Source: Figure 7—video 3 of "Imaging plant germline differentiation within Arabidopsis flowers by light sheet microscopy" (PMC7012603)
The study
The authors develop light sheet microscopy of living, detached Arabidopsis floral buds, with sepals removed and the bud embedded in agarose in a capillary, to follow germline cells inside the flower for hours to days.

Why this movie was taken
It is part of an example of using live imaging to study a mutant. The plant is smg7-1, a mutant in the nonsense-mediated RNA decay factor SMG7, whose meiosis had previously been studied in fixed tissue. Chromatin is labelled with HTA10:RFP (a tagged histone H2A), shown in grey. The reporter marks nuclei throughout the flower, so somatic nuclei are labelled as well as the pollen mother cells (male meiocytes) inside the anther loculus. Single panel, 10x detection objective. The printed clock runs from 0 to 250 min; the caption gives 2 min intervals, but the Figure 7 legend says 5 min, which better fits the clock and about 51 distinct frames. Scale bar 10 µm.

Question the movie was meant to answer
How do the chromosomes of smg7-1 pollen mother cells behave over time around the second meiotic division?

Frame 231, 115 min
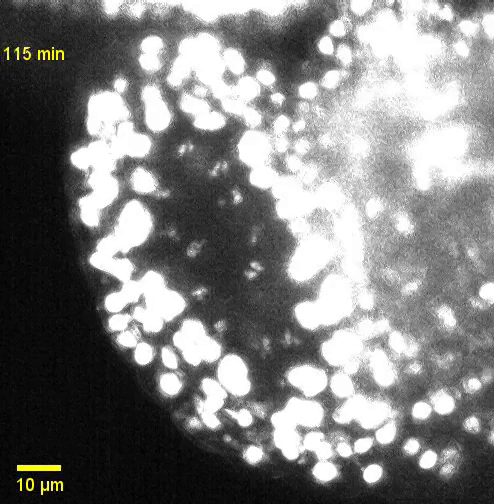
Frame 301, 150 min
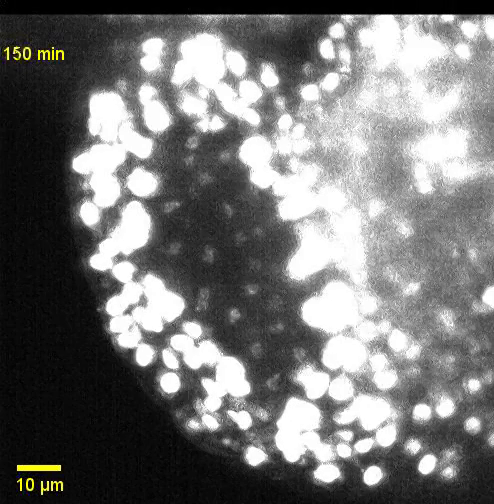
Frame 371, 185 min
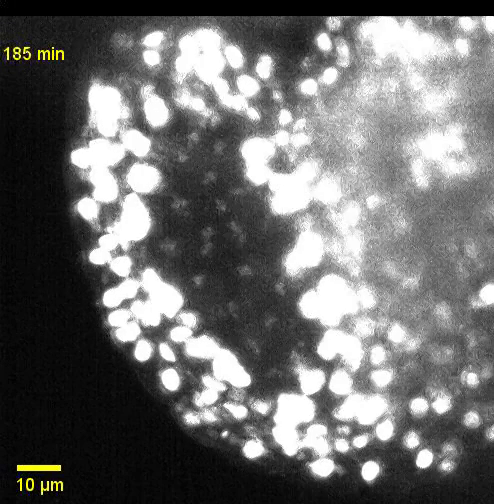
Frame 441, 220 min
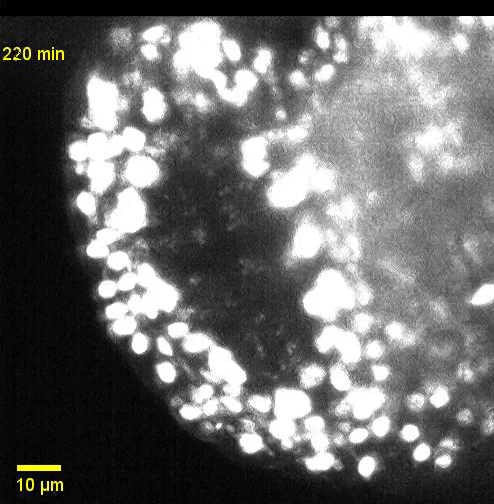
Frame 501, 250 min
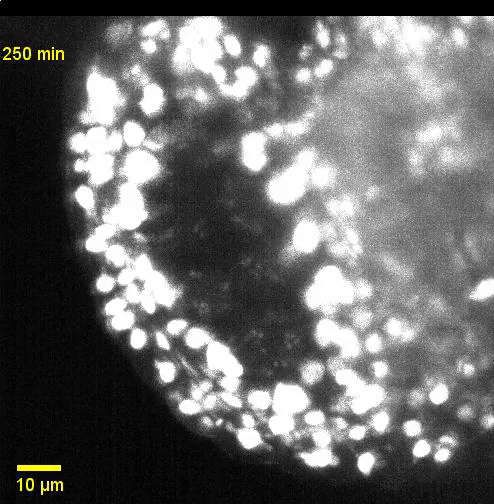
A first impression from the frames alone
Chromosome groups scatter early, without two sets moving apart. Frames: compact groups at 185 min become many loose specks about 1 µm across by 190-205 min. Scatter starts about 10-15 min after condensation, sooner than the 30 min preceding each ordered anaphase, and no paired sets appear. Inference: unpaired chromatids may be shuffled by spindles as soon as these form, so dispersal need not require an anaphase trigger. Other possibilities are mixing between neighbouring spindles in one undivided cytoplasm, or chromosome breakage, since the specks look smaller than earlier bodies.

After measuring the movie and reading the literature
Chromosomes scatter in an extra meiotic division
In one anther chamber of an Arabidopsis mutant that cannot stop meiosis, chromosomes that condense a third time loosen into scattered specks, as the authors reported; whether this happens sooner than in a normal division, or without two sets forming, is not established by this movie.

Arabidopsis male meiocytes should stop after two divisions; in smg7-1 they do not. In this loculus the chromosomes complete an ordered second division, relax into telophase II nuclei, recondense at about 175 min, and loosen into specks. The first reader proposed that this scatter comes early and without two sets parting, so that no anaphase trigger is needed.

Two of those three points are not established. On timing, I followed 11 condensed groups in the third round and 10 in meiosis II. The median delay from condensation to loosening was 20 against 25 min, a gap of one sampling step. When meiosis II was dimmed to the third round's brightness the difference was no longer significant in any of 12 repeats. The groups share one loculus and are not independent. On paired sets, 4 of 11 groups pass through a two-body look. Five single chromatids could be parted unequally by a triggered anaphase, and this movie cannot exclude that. Meiosis II groups also sometimes spread before anaphase.

The scatter itself is real. The fraction of small bodies rises from 0.11 at 185 min to 0.65 at 200 min, with 26 bright peaks against 8 noise peaks, and 10 of 11 tracked groups lose their compact core. One never does, another looks compact to 215 min, and a wider tracker counted only 6 of 11. Size measures carry some brightness bias.

The specks are about as wide and bright as anaphase II bodies, and a telophase II nucleus holds about 5.5-6.8 of them, near the five chromatids expected. Whole single chromatids are the simplest reading. Breakage has no support, but half-size pieces would mostly be missed.

The second smg7-1 movie scatters within 5-20 min of compact post-anaphase groups, though without decondensing first, so it cannot test the third-round delay. The wild-type nuclei stay intact by eye.

The best explanation is an attempted third division of unreplicated chromatids, inferred from smg7-6, where four spindles each hold about five chromatids, and from similar third divisions in tdm and stable-TAM plants. No spindle, centromere or cell border is labelled here, so cause and mechanism are untested.

The source paper already reports the core event: its text describes figures resembling irregular anaphase II and Figure 7 shows them as anaphase III. What remains beyond it is a small, single-movie measurement of delay and speck signal. Tubulin and centromere labels at 1-min intervals would settle whether chromatids leave before a trigger.

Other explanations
1. A triggered anaphase III that parts five chromatids unequally, such as 2 and 3. For: two-body looks in 4 of 11 groups; lag close to meiosis II after dimming. Against: no lasting compact pairs as after anaphase II, when two groups stay visible at 145-150 min. Likelihood 0.45.
2. Apparent earliness from low signal. For: dimming meiosis II raises its early-drop fraction from 0.2 to 0.44 and removes significance. Against: median lag of dimmed II still 20-25 v 20. Likelihood that it explains most of the timing gap 0.5; it does not explain the specks themselves.
3. Mixing between neighbouring spindles in one cytoplasm. No membrane or tubulin label, so untested. Contribution 0.5, sole cause 0.1.
4. Chromosome breakage. Against: width and flux match anaphase II bodies. Limit: half-size pieces mostly undetected. Likelihood 0.07.
5. Focus, drift, bleaching or noise artefact. For: partial projection, drift-corrected, fading. Against: 26 v 8 noise peaks at 200 min and similar contrast at 180-205. Likelihood 0.05 to 205 min, high after 215.
6. Photodamage. Similar scatter in video 2 at 80 min and published recondensation cycles speak against. Likelihood 0.05.

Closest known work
PMC7012603 (source, opened): same movie, names the scatter anaphase III. Nearest.
PMC8509889 (opened; text only, figures not seen): smg7-6 cells reassemble spindles up to four more times, four spindles each with about five unreplicated chromatids, unequal chromatin. Same event in a weaker allele, timed by spindles; the text gives no condensation-to-dispersal delay.
PMC3406007 (opened, passages): tdm and stable TAM, third division with four spindles, chromosomes dispersed (TAM); fixed cells.
PMC4752240 (opened, passages): single chromatids fail to align at metaphase II in spo11-1 rec8; tdm1 attempts a third division.
PMC6232500 (opened, passages): random chromatid distribution in late smg7 meiocytes, fixed.
PMC13284301: opened by keyword, no matching passage.
Left as new: only a single-movie lag and speck-signal measurement.

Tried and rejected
My earlier claim of a 15-20 min lag against 30 min, "about half": withdrawn after per-group lags (20 v 25) and the dimming control. Meiosis I lag was read by eye from the supplied sheets and not measured per group, so it is no longer used. The first automatic meiosis II seeds included duplicates, wall-touching and blank positions (its two sets of lags were also unequal); 10 distinct groups kept in a check. Counting bodies round each group: neighbours contaminate the window, so not used as a two-set test. Dimming metaphase II to 0.3 raises small components to as much as 0.49 and dimmed 180-185 min frames also rise (to 0.37), so the small-fraction measure has a brightness bias. Loculus-wide contrast did not mark scatter. First detection run returned nothing. First video 2 mask leaked, replaced. Cells are not outlined, so 20 chromatids per cell could not be counted.

